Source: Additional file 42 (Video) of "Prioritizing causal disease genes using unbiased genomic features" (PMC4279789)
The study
The authors built a machine learning method that ranks genes by how likely they are to cause a disease, applied it to heart traits including dilated cardiomyopathy, and tested some candidate genes by knocking them down in zebrafish embryos with morpholinos.

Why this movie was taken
FLNC was one of the candidates. The caption says only that this is cardiac imaging of the flnc morphant; from the text, the embryo was injected with a splice-blocking morpholino against flncb, one of two zebrafish orthologs of human FLNC. It is a single greyscale panel of transmitted light, with no fluorescent marker, labels, clock, scale bar or control alongside. The methods describe videos of beating hearts in live embryos at 48 hours post-fertilization, taken at 250 frames per second on an upright microscope with a 5x objective; that these settings apply to this file is likely but not stated. The playback speed relative to real time is not given, and many frames are repeats (about 363 distinct of 1088).

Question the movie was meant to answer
What do the shape and the beating of the heart look like in a living embryo after flncb knockdown?

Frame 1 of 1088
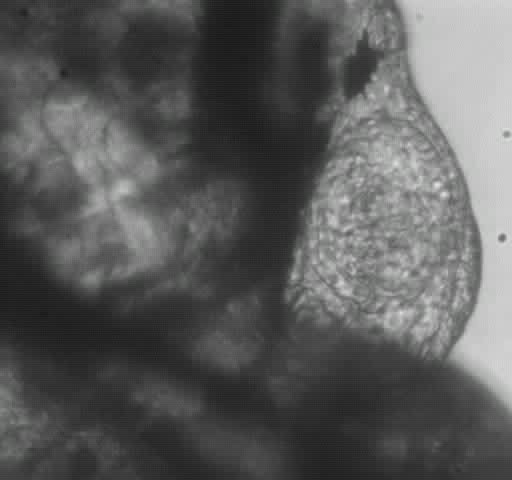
The heart of a zebrafish embryo sits in its pericardial sac, bulging between the head and the large, opaque yolk. At about 48 hours, the likely age here, a zebrafish heart has two chambers: blood enters the atrium from the yolk surface, passes the atrioventricular canal into the ventricle, and leaves through the outflow tract toward the gill arches. A wave of excitation along this path makes each chamber squeeze in turn, normally two to three times per second. Filamin C crosslinks actin and helps anchor the contractile apparatus at Z-discs and cell junctions, so knocking down flncb asks whether the heart wall can still keep its shape and bear the load of each beat. Embryos this small get oxygen by diffusion, so even a failing heart can be filmed alive.

Here a rounded chamber fills much of the bulge, its wall visible as a curved contour inside the smooth outer body wall. The grainy interior probably combines blood cells, heart wall and overlying skin. That broad outline would suit a filled, relaxed chamber, but only motion can show the phase of the beat or which chamber this is. The sac protrudes, which could mean mild pericardial swelling, though without a control I can't be sure.

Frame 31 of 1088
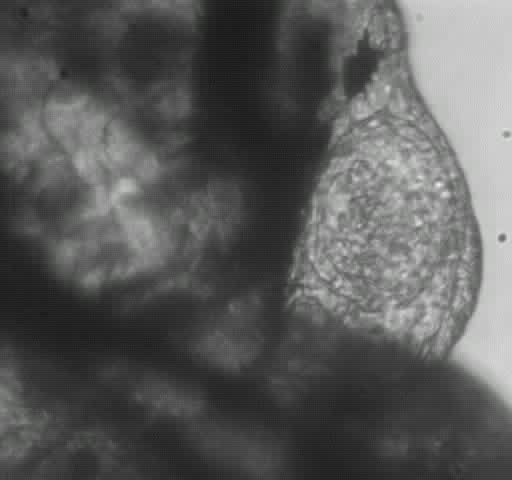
The heart is full and nearly at rest, with blood still creeping inside it: the body wall and the rounded outline hold still while grain in the middle of the chamber drifts slowly from the head end toward the yolk. That steady, shared direction suits blood cells carried by the last of the filling better than a moving wall. Late in the interval the head-side contour sharpens into a peak and a smoother, clearer rim shows on the side facing the body.

The peak is the first wall movement, and it stays at the head end. It could be the start of a contraction, or a neighbouring chamber pushing a last portion of blood into this one; one still can't separate them. The rim could be wall, the cardiac jelly between muscle and endocardium, or fluid around the heart. The contour near the yolk has barely moved and the drifting grain covers as much of the chamber as before, so the squeeze itself has not begun and the strength of the flncb-knockdown heart can't be judged yet.

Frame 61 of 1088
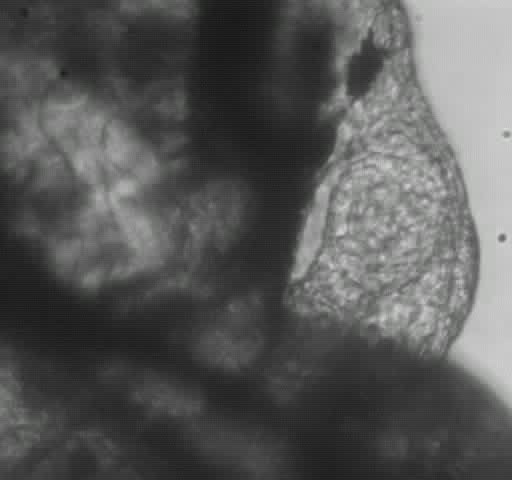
The heart now makes its first clear inward stroke, and it pushes blood toward the head. The head-side contour starts to withdraw while the rest of the chamber is still full. For a moment the grain inside speeds up toward the yolk and the yolk-side outline rounds out, so the peak at frame 31 probably belonged to a last push of blood into this chamber, or to its head end contracting first. The body-side wall slides toward the head, then pulls off the body and opens a smooth crescent, most likely pericardial fluid taking up the space the heart gives up. The edge facing the yolk draws in as well.

As the walls close in, grain in the body and yolk halves runs inward and headward, as blood squeezed toward an exit at the head end would. Cardiomyocytes shortening together would do this, so the flncb-knockdown wall can still contract. The grainy tissue showing at the head end isn't clearly new blood; it may be tissue the retreating chamber uncovers. The stroke is still under way.

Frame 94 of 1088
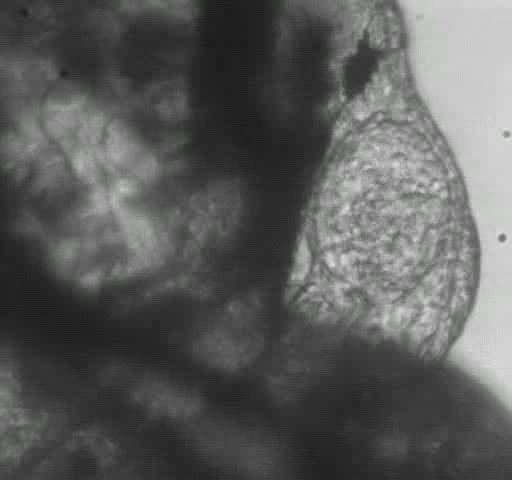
The heart finishes its squeeze early in this interval, then relaxes and refills from its head end. The body-side wall keeps moving inward for a few frames after frame 61 before it stops. The head-side wall reverses first, rising back toward the head while the fluid crescent is still about as wide as before. The body-side wall then swings outward, closing the crescent from its head end down to a small pocket near the yolk.

The grain inside shows why the order runs this way: it streams from the head end toward the yolk and fans out as the chamber widens, so blood reaches and stretches the head-side part first. Cardiomyocytes clearing calcium and letting go would allow this. An inlet at the head end would suit a ventricle receiving blood through the atrioventricular canal, but blood falling back from the outflow tract would look similar, and neither opening is visible.

After flncb knockdown the wall still recoils and refills. The squeeze drew in the head, body and yolk sides, so it was not confined to one wall; without a control I can't call it normal or weak.

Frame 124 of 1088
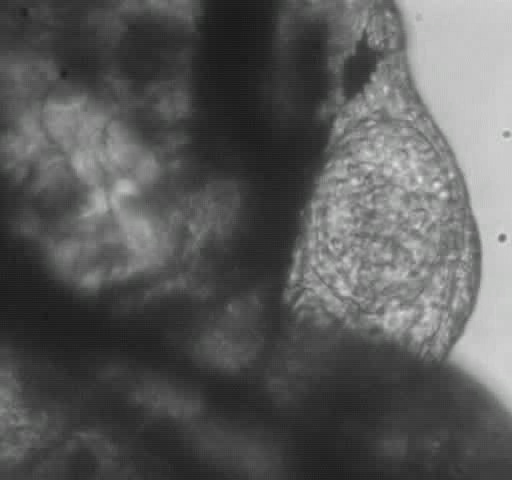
The chamber finishes refilling and settles into its widest state as the inflow slows. Early in the interval the body-side wall keeps swinging outward until the last pocket of pericardial fluid near the yolk has almost closed, so the heart again takes up nearly all the visible space in the sac. After that the outline barely moves. The grain inside goes on streaming from the head end toward the yolk, but at less than half its earlier speed by the end. A fast expansion and a slowing stream fit relaxed cardiomyocytes being stretched by incoming blood until the wall, or the tight sac around it, resists further filling.

Late on, a curved contour emerges at the yolk side, rounding off the lower end of the chamber. It could be the chamber's own wall pushed out by blood, or its border with another chamber; tilt into focus could also reveal it. The dark head-side peak has meanwhile softened. Since it was also there as the squeeze began, it marks the head end in motion rather than fullness or filling.

The flncb-knockdown wall thus returns to a smooth, rounded shape without a visible local bulge or tear.

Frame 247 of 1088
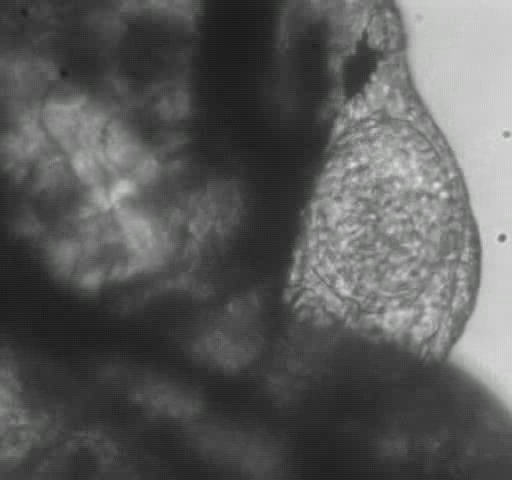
The heart runs through another contraction and refill and returns to almost the same full state, so the flncb-knockdown muscle is beating repeatedly with a consistent pattern. The order matches the earlier beat: the head end tightens first, the fluid crescent opens along the body side, the head-side wall rises while that crescent is still wide, and the body-side wall then closes it.

Comparing the two beats separates blood from wall. In the full state the grain in the middle of the chamber differs from one beat to the next, as loose blood cells would. At the deepest squeeze the same specks reappear in the same places, so there we are looking mostly at heart wall and overlying tissue, and most of the moving blood has left that region. The squeeze therefore empties the chamber more than its broad outline suggests.

The grainy tissue on the yolk side of the oblique border at that moment also repeats, so it is more likely folded or overlapping tissue than a second chamber filling with fresh blood. The chamber and sac are no wider than before. The ejected volume can't be read from one projection.

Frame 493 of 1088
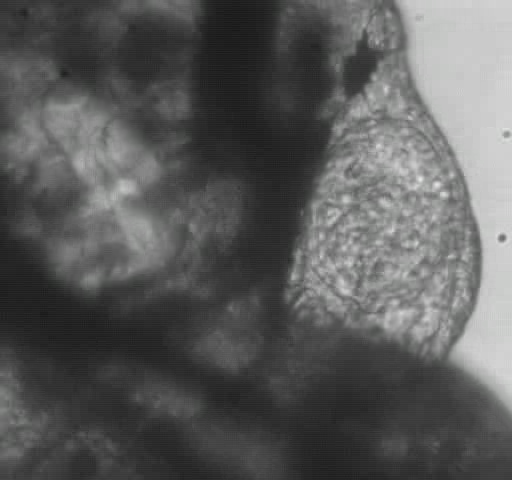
The flncb-knockdown heart is keeping a steady rhythm: the chamber returns to almost the same full, rounded state about every 123 frames, and the two squeezes in this interval fall whole numbers of such periods after the earlier ones. That regularity suggests stable pacemaking, with no dropped beat. Its real rate can't be derived, because the playback speed is unknown.

Within each cycle the chamber stays full for a while, with blood drifting slowly from the head end toward the yolk. Just before the squeeze that drift quickens and the yolk-side contour rounds off, perhaps as the atrium adds its last blood. The wall then pulls in quickly, opening the fluid crescent. Refilling takes longer, again starting at the head side and ending as the body-side wall closes the crescent. Quick shortening and slower relaxation are usual for heart muscle.

Neither chamber nor sac has visibly enlarged. However, a few beats are too brief to reveal dilation or fluid buildup, which would probably take hours, so this doesn't rule out a weakened wall.

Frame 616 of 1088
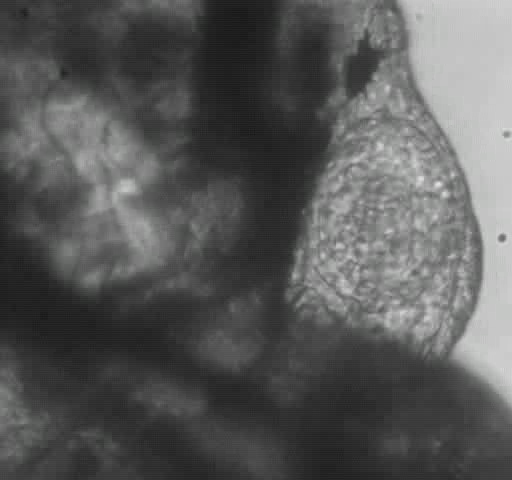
The flncb-knockdown heart completes another beat on schedule, returning after the same 123 frames to nearly the same full, rounded state, so neither its rhythm nor its resting size has visibly drifted. The chamber stays broad at first, then its yolk-side contour rounds off and the wall pulls in from the head and body sides. Refilling again starts at the head side and ends with the body-side wall pushing out the fluid crescent.

An oblique border reappears over the lower chamber during contraction and early refilling, then gives way to the rounded contour as the chamber fills. The grain on its yolk side is again the same as in earlier beats, which suits a fold or an overlapping wall brought into view by the squeeze. It gives no good sign of an atrium filling with blood, so conduction between chambers can't be read from it.

The outer body wall is drawn in slightly with each squeeze, by about a sixth of the distance the body-side heart wall travels, so most of the freed space is taken up inside the sac, probably by shifting fluid. Any loss of filamin C here has not visibly disrupted coordinated shortening and recoil; its effect on force remains untested.

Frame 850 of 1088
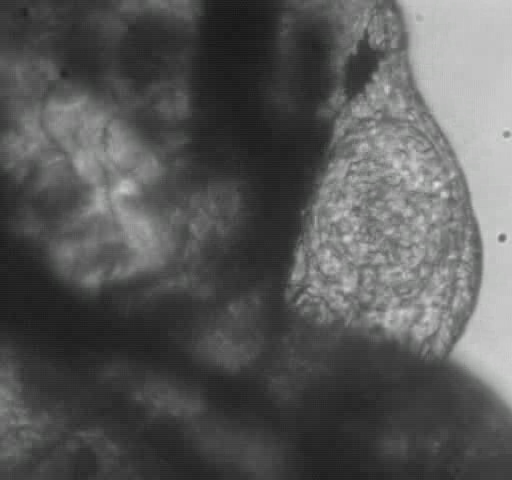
The flncb-knockdown heart is still beating with the same pattern and period, and its resting state hasn't changed. After nearly two more cycles the chamber is about as broad as before and sits in a sac of the same outline. The yolk-side contour is less distinct only because this frame catches the end of refilling, slightly earlier in the beat.

The chamber stays full for nearly half of the cycle. It then empties in roughly an eighth of the cycle and takes about a third to refill, from the head side first, before the body-side wall displaces the last of the fluid crescent. During the long full phase blood keeps creeping toward the yolk, so the pause is slow filling rather than a complete stop. It probably also lets the muscle clear calcium fully before the next beat.

The motion shows no visible fatigue over these beats, but neither pumped volume nor a subtle loss of force can be judged without a control.

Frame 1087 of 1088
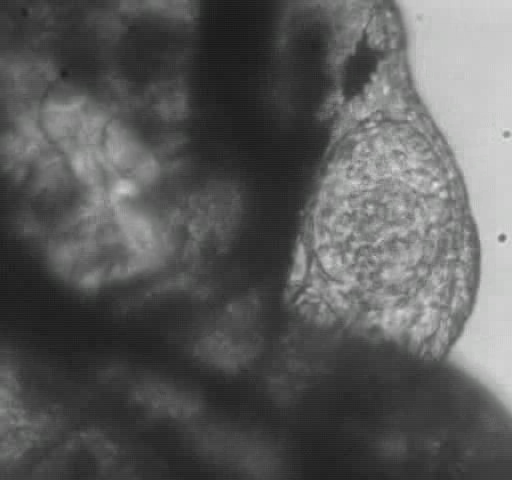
The flncb-knockdown heart ends the recording as it began, beating to the same schedule, and this frame catches it late in refilling with a last pocket of pericardial fluid still closing near the yolk. The resting chamber is as broad and rounded as before.

The wall moves out of step. After the long full pause the head side withdraws first, then the body side and the edge facing the yolk. The head side also re-expands first, while the crescent is still wide. Blood moves with it: grain runs headward during the squeeze, then streams from the head end toward the yolk as the chamber refills. Filling from the head end explains why that part stretches first, though muscle that shortened first may also relax first. A chamber that fills and empties at its head end would suit a ventricle with its inlet and outlet there, but backflow would look alike, so its identity remains unproven.

Overall, the movie shows a rhythmic, coordinated heart whose squeeze clears most of the moving blood from the middle of the chamber. Whether the chamber is dilated, or its force reduced by filamin C loss, needs a control embryo.

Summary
The embryo's heart beats inside a nearly still pericardial sac, as cardiomyocytes shorten together and then relax while blood refills the chamber. The flncb-knockdown heart repeats one pattern with little variation. A broad, filled chamber (frames 1, 247, 616) tightens, its head-side wall withdraws first, and a crescent, probably pericardial fluid, opens along the body side (frame 61) as blood runs inward and headward. The head side then re-expands, blood streams from the head end toward the yolk, and the body-side wall closes the crescent, which has nearly gone in frame 1087. The crescent opens nine times, near frames 51, 175, 297, 421, 547, 669, 793, 915 and 1037, so a beat takes about 123 frames and none is missed. Emptying takes roughly an eighth of each cycle, refilling about a third, and the chamber stays full for nearly half. Such regularity points to stable pacemaking and repeatable spread of excitation. Neither resting chamber nor sac visibly grows over these nine beats. The chamber is probably mostly ventricle, but no inlet, outlet or second chamber can be identified with confidence.

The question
The movie answers this partly. After flncb knockdown, the heart is a broad, smoothly rounded chamber that nearly fills a protruding sac when relaxed (frames 1, 247, 616), with no visible tear or local bulge. It contracts rhythmically and empties well in this view. The area of grain that changes from beat to beat, probably blood cells, shrinks at the squeeze to about a third or less of its full extent, although the grainy tissue around it keeps the outline looking broad. The exact fraction depends on how that area is defined and is not an ejection fraction. The large resting chamber could fit dilation, but one view, uncertain chamber borders and no control mean neither dilation, weakness nor swelling is established. Morpholino off-target effects also can't be excluded. Real heart rate and ejected volume remain unknown.

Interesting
First, the crescent opens almost at once along its length but closes from its head end toward the yolk. The slanted opening edge in a kymograph taken straight through it comes from the tilt of the gap, while the closing order remains when the line follows the body wall. Filling from the head end would explain it; regional relaxation or rocking could add to it. Calcium imaging with a myocardial membrane reporter would separate them.

Second, blood enters from the head end, creeps toward the yolk through the whole full phase, quickens just before the squeeze, then reverses headward. The quickening coincides with the early head-side movement and might be an atrial push, in other zebrafish hearts the step before ventricular contraction (PMC4161048 maps the electrical delay between the chambers). Filling and emptying at one end could mean neighbouring inlet and outlet, or leakage back. Confidence in the flow is good, in its cause low; tracking labelled blood cells with both chambers marked would test it.

Third, rhythm and emptying both look preserved, so any effect of the knockdown may lie in wall strength or resting size rather than in pacemaking. Mice lacking filamin C have ruptured ventricular muscle without obvious sarcomere disarray (PMC9907827), so an intact beat would not exclude a fragile wall. This is a guess. If displayed frames were spaced at 250 per second, the rate would be about two beats per second, near normal. If instead each distinct image were one such exposure, it would be about six, too fast for an embryo, but the real spacing is not given. Timestamped recordings comparing controls, flncb mutants and rescued embryos, with ejection fraction and sarcomere imaging, would test it.

